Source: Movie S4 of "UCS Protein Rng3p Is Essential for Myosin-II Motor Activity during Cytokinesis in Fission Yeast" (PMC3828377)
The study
The authors use genetics, live-cell imaging and assays of purified motors to ask how Rng3p, a UCS-family myosin regulator, affects the different myosins of Schizosaccharomyces pombe. Rng3p is essential, so they use the temperature-sensitive mutant rng3-65, which loses Rng3p function at 37°C.

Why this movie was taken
It is part of the live-cell tests of unconventional myosins. Myo52p is a type-V myosin involved in intracellular transport on actin cables; here it is tagged with three copies of GFP (Myo52p-3xGFP), so bright signal in the greyscale images reports where Myo52p is. Two labelled panels: wild-type on the left, rng3-65 on the right. Both strains were grown at 37°C for 5 hours before imaging. Images are single-plane epifluorescence, one every 1.5 s; playback is 10 frames/s (15× sped up). No clock or scale bar is visible in the frames seen.

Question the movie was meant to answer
How does Myo52p-3xGFP behave over time in wild-type cells and in rng3-65 cells at the restrictive temperature, and do the two differ?

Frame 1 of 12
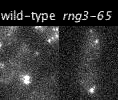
Fission yeast cells grow at their tips, and Myo52p helps supply that growth. This two-headed myosin-V walks along actin cables, which in this yeast are assembled from the cell poles by the formin For3p, and it carries secretory vesicles to sites of wall synthesis (PMC3386988). An active motor pool should therefore appear as small moving particles in the cytoplasm and as a concentration where the cables converge. UCS proteins such as Rng3p are thought to help myosin heads fold or stay functional, so the experiment asks whether Myo52p still localizes and travels after five hours at 37°C have removed Rng3p function.

At the start, Myo52p-3xGFP is concentrated in both strains. The central wild-type cell holds one large, intense accumulation near a cell border, probably a growing tip, though the outlines are too faint to exclude a division site. It also holds a faint particle in a dim cytoplasmic haze, while neighbouring cells carry clusters of bright puncta. The rng3-65 cell has a compact accumulation near one end and smaller spots toward the other, so Myo52p has not simply dispersed without Rng3p function. Its end pool gives roughly half the signal of the wild-type one, while the cytoplasmic haze is similar; different cells, focus or display scaling could explain that. One still cannot show whether these motors are walking; that needs the following frames.

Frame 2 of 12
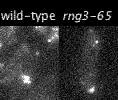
Both strains hold their Myo52p accumulations in place over this short interval, so the tip pools are persistent structures rather than chance gatherings of passing particles. In the wild-type cell the large accumulation keeps its position while its ragged edge changes slightly. That could reflect motors and vesicles joining or leaving, but the change is too close to the noise to count as traffic.

The faint wild-type particle barely moves. In other work on this yeast, Myo52p cargo travels toward the tips at about 1.2 µm/s (PMC3386988), so this particle is probably paused or tethered rather than running along a cable.

In rng3-65, the compact end accumulation and the brighter spot toward the other end also stay put. Their persistence shows that Myo52p remains clustered without Rng3p function, but a stationary cluster could contain either working motors or inactive ones, so motility remains untested in both strains.

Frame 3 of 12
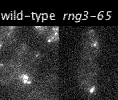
Small Myo52p particles now shift in both strains, so the rng3-65 spot is not permanently fixed as its earlier stillness might have suggested. In rng3-65, the spot nearer the upper end moves about 0.6 µm (judged from a typical cell width) away from that end and toward the cell middle and looks broader. A faint companion lay just ahead of it on that side, so the two may have merged, and part of the shift could come from that. The wild-type particle makes a similar shift of about 0.5 µm toward the large accumulation, which weakens the idea that it is tethered. Either could be a short run along an actin cable, but a single step fits equally well with diffusion or with a cable carrying attached motors as it moves or bends.

The wild-type accumulation now resolves into several lobes, so it is probably a cluster of Myo52p-bearing vesicles or motor groups that rearrange while the pool as a whole stays put. The rng3-65 end accumulation also changes shape slightly in place, although small focus changes could contribute in a single plane. Losing Rng3p function has therefore not frozen Myo52p, but directed transport remains unproven.

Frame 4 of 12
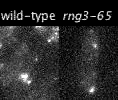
Myo52p particles now appear to be making sustained movements, which strengthens the case for motor-driven transport. The faint wild-type particle advances again toward the large accumulation, by about 0.8 µm (judged from a typical cell width). A second step in the same direction is harder to explain by diffusion, and probably means the motor is running along an actin cable toward the site where Myo52p collects. Cable sliding or bending could still carry it.

In rng3-65, the upper spot also continues toward the cell middle, by only about a third of that distance. This hints that Myo52p can still move directionally without Rng3p function, but one particle per strain cannot establish a speed difference.

The wild-type pool rearranges again, with a broad upper mass and a more distinct lobe beside it, consistent with mobile vesicle or motor clusters held at one site. The rng3-65 end accumulation stays compact and in place, so its retention there persists.

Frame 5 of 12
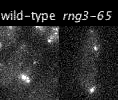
Myo52p particles keep going the same way in both strains, now for a third step, so directed transport is the best reading even without Rng3p function. The wild-type particle again moves toward the tip pool, by about 0.8 µm (judged from a typical cell width). The rng3-65 spot covers about 0.6 µm, toward the cell middle and the far-end accumulation. It is faster than in the last interval but still behind the wild-type particle.

Diffusion would be expected to produce reversals, so both particles are probably carried along actin cables. The cables themselves do not explain the two equally well. In this yeast, cables nucleated at the tips flow back toward the cell centre (PMC2605553). Such flow would push passive cargo away from the wild-type pool, opposite to that particle's direction, so a walking motor is the better explanation there. The rng3-65 spot is leaving one end for the middle, the direction in which cables from that near end would flow, so passive carriage remains a real alternative for it.

The wild-type pool's outlying lobe draws closer to the main mass, probably as vesicle or motor clusters shift locally. The rng3-65 end accumulation stays in place.

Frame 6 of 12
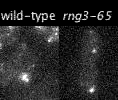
Myo52p transport continues in both strains, with the wild-type and rng3-65 particles each taking a fourth step in the same direction. The wild-type particle moves closer to the tip pool and the rng3-65 spot moves farther toward the pool at the far end. Each covers roughly 0.7 µm, judged from a typical cell width, or a little under 0.5 µm/s at 1.5 s per frame. That is slower than the roughly 1.2 µm/s reported for Myo52p cargo in growing cells (PMC3386988), so both runs may include brief pauses or movement in depth that a single plane cannot show. The wild-type particle is probably walking toward the cable ends. The rng3-65 motor does not look obviously slower in this interval, though this is one particle per strain, and carriage by a flowing cable is not excluded for it.

The wild-type pool's lobes partly merge into a broader mass, consistent with local shuffling of vesicle clusters. The rng3-65 end pool holds its place, still retaining Myo52p.

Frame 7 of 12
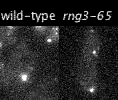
Wild-type Myo52p makes a fifth step toward the tip pool, while the rng3-65 spot keeps its direction but slows. The wild-type particle, now faint and blurred and probably slightly out of focus, covers roughly 0.7 µm (judged from a typical cell width) and is nearing the pool, as expected if its motor is delivering cargo along a cable that ends there. The rng3-65 spot advances only about half as far toward the far-end pool. It stays bright and sharp, so it has not visibly lost motor. A brief pause, a cable crossing or movement in depth could explain the short step.

Since both began moving, the rng3-65 spot has averaged about 0.3 µm/s against nearly 0.5 µm/s for the wild-type particle. One particle per strain does not make that a weakened motor, and slow carriage by a cable flowing from the near end would look similar.

The wild-type pool's lobes draw into one compact mass, and a cluster in a neighbouring cell also rounds up, probably as vesicle or motor groups crowd together, though focus could contribute. The rng3-65 end pool stays in place.

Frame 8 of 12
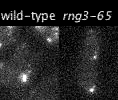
Myo52p in rng3-65 makes a much longer step, so the short one in the last interval was probably a pause or movement in depth rather than a failing motor. Its spot covers about 1 µm (judged from a typical cell width), still toward the far-end pool, or roughly 0.7 µm/s, a little more than the wild-type particle in the same interval. A sixth step without reversal, and an acceleration far from the end it left, make walking along an actin cable likelier than passive carriage, even with Rng3p inactivated.

The wild-type particle also advances, by about 0.8 µm, and now lies at the edge of the tip pool, though it has not clearly merged. In rng3-65, the end pool keeps the fringe that has pointed toward the cell interior on the same side since the start. It is a little clearer now, probably because of small changes in focus or cargo arrangement rather than a new arrival.

The wild-type pool lengthens again, so its compaction last time was transient.

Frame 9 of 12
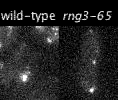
Myo52p in rng3-65 keeps travelling without Rng3p function: its spot makes a seventh step the same way, again about 1 µm (judged from a typical cell width), or roughly 0.7 µm/s. Two long steps in a row after the slow one fit a motor that paused and resumed its run along an actin cable, rather than one losing activity.

Behind it, a much fainter spot lies about 2 µm back, close to where one trailed the traveller in the last interval. It is probably a separate Myo52p particle, uncovered as the bright one moves on, or material left behind on the way. It does not share the fast run.

The wild-type particle, by contrast, has almost stopped at the edge of the tip pool and remains just distinguishable from it. It has probably reached the crowded zone where cables end and cargo waits before tethering or fusing, so this slowing reflects arrival rather than a slower motor. A fainter speck behind it may be a second cargo, but it is close to the noise. The rng3-65 end pool stays in place.

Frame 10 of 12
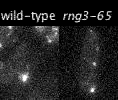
The wild-type cell appears to have taken its Myo52p particle into the tip pool: the particle that sat at the pool's edge can no longer be told apart from it, leaving a bright core with a diffuse fringe. This is the likely end of a delivery run, with motor and cargo joining those already held at the growth site. Loss from the focal plane would look similar, and fusion of the vesicle itself cannot be seen. The faint speck behind it has not advanced as a distinct particle, so the suggestion of a second incoming cargo gains no support.

In rng3-65, the travelling spot slows again, moving only about a third of a micrometre (judged from a typical cell width) toward the far-end pool. It had resumed full speed after its earlier slow step, so this is probably another pause or movement in depth; a less processive motor remains possible. A small spot persists at the opposite cell end, so Myo52p still occupies both ends without Rng3p function.

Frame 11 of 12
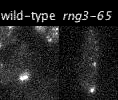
The rng3-65 cell's travelling Myo52p spot has now almost stopped, well short of the far-end pool. Its displacement is close to the noise, after a shortened step last time, while its brightness is little changed, so it has not visibly shed motor. It is probably paused, perhaps at a cable end or crossing, or moving in depth. Detachment from the cable is also possible, and reduced processivity without Rng3p function cannot be excluded. The earlier directed run still argues against complete loss of motility.

The faint spot left behind it also stays roughly where it was, and a weak spot remains at the opposite cell end. Myo52p therefore still marks both ends of this cell, very unequally.

In wild type, the tip pool changes from a compact core into two joined lobes, so its motor and vesicle clusters keep shifting within seconds. The delivered particle has not reappeared separately, which fits incorporation into the pool, although focal loss remains possible.

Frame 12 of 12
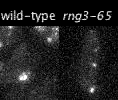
The rng3-65 cell's travelling Myo52p spot stays nearly still for a second interval, short of the far-end pool and about as bright as before. Holding position suggests the cargo is still tethered, perhaps to a cable, although a large vesicle could also diffuse too slowly to show. The faint spot behind it, nearer the opposite end, is clearer now but has stayed within about half a micrometre of the same place for several frames, so it is more likely a paused or tethered particle than a second cargo on the move.

In wild type, the tip pool keeps its two lobes, and a small satellite shows at its cytoplasmic edge. It sits within a fraction of a micrometre of where the incoming particle stopped. The particle may therefore have stayed docked at the edge and only been hidden or out of focus, although new cargo at the same place would look alike. The delivery inferred before is less certain.

Across these frames, Myo52p clusters and makes directed runs of similar average speed in both strains, a little under half a micrometre per second, so its motility does not visibly require Rng3p. One tracked particle per strain cannot exclude subtler defects in speed or run length.

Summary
Fission yeast cells use Myo52p, a myosin-V, to carry vesicles along actin cables to sites of growth. Over 12 frames (16.5 s at 1.5 s per frame), Myo52p-3xGFP formed lasting bright pools and small travelling particles in both strains.

In wild type, a faint particle moved toward the pool, probably at a growing tip, from about 3 s. It reached the pool's edge at about 10.5-12 s and became indistinguishable at 13.5 s. A satellite at 16.5 s lies almost where it stopped, so it may have docked there without being incorporated. The pool meanwhile changed shape repeatedly without dispersing.

In rng3-65, a spot left the region near one end and travelled toward the far-end pool. It averaged about 0.3 µm/s to 9 s, with a slow step at the end, then about 0.7 µm/s until 12 s, and nearly stopped short of the pool by 15-16.5 s. A fainter spot behind it, followed from about 12 s, stayed roughly still. Averaged over their runs, both travelling particles moved a little under half a micrometre per second, scaled only from typical cell width. That is below the 1.2 µm/s reported for Myo52p cargo (PMC3386988). Such persistent runs are probably made by motors walking on cables.

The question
The movie answers this partly. Myo52p behaves similarly in both strains: it is retained in pools (frames 1-12) and particles move persistently in one direction, the wild-type one in frames 3-8 and the rng3-65 one in frames 3-9. Losing Rng3p function therefore does not visibly abolish Myo52p clustering or motility. The rng3-65 pool gives about half the signal of the wild-type pool while the cytoplasmic haze is similar, but one cell per strain, focus and display scaling leave that uninterpretable. The rng3-65 spot stalls before reaching a pool (frames 10-12), whereas the wild-type particle slows at its pool (frame 9), but one tracked particle per strain cannot establish differences in speed, run length or particle number. The movie also does not itself show that Rng3p is inactive in this cell.

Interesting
1. The rng3-65 spot moved slowly, ran fast, then stalled mid-cell (frames 3-12). Motors may pause at cable ends or crossings, or lose processivity. The slow first leg could also be carriage by cables flowing from the near end toward the centre (PMC2605553), which would not be motor walking; the faster leg is harder to explain that way. I am fairly sure of the speed changes and stall, unsure of their cause. Tracking many particles in both strains with a cable marker, in three dimensions, would test this.

2. The rng3-65 cell kept a strong pool at one end and only a weak spot at the other, which persisted but varied in clarity (frames 1-12). It may be growing mainly at one end, with the particle supplying that end. Confidence is low from one cell in one plane. Imaging wall growth alongside Myo52p through full stacks, in both strains, would show whether the bias is real.

3. The wild-type pool split into lobes, compacted and split again within seconds (frames 4, 7, 11) while staying in place. Vesicle clusters may be mobile but confined. Confidence is moderate for rearrangement, though focus could contribute. Photobleaching would measure exchange, and imaging with an exocyst or vesicle marker, with and without actin depolymerization, would show what holds the pool.

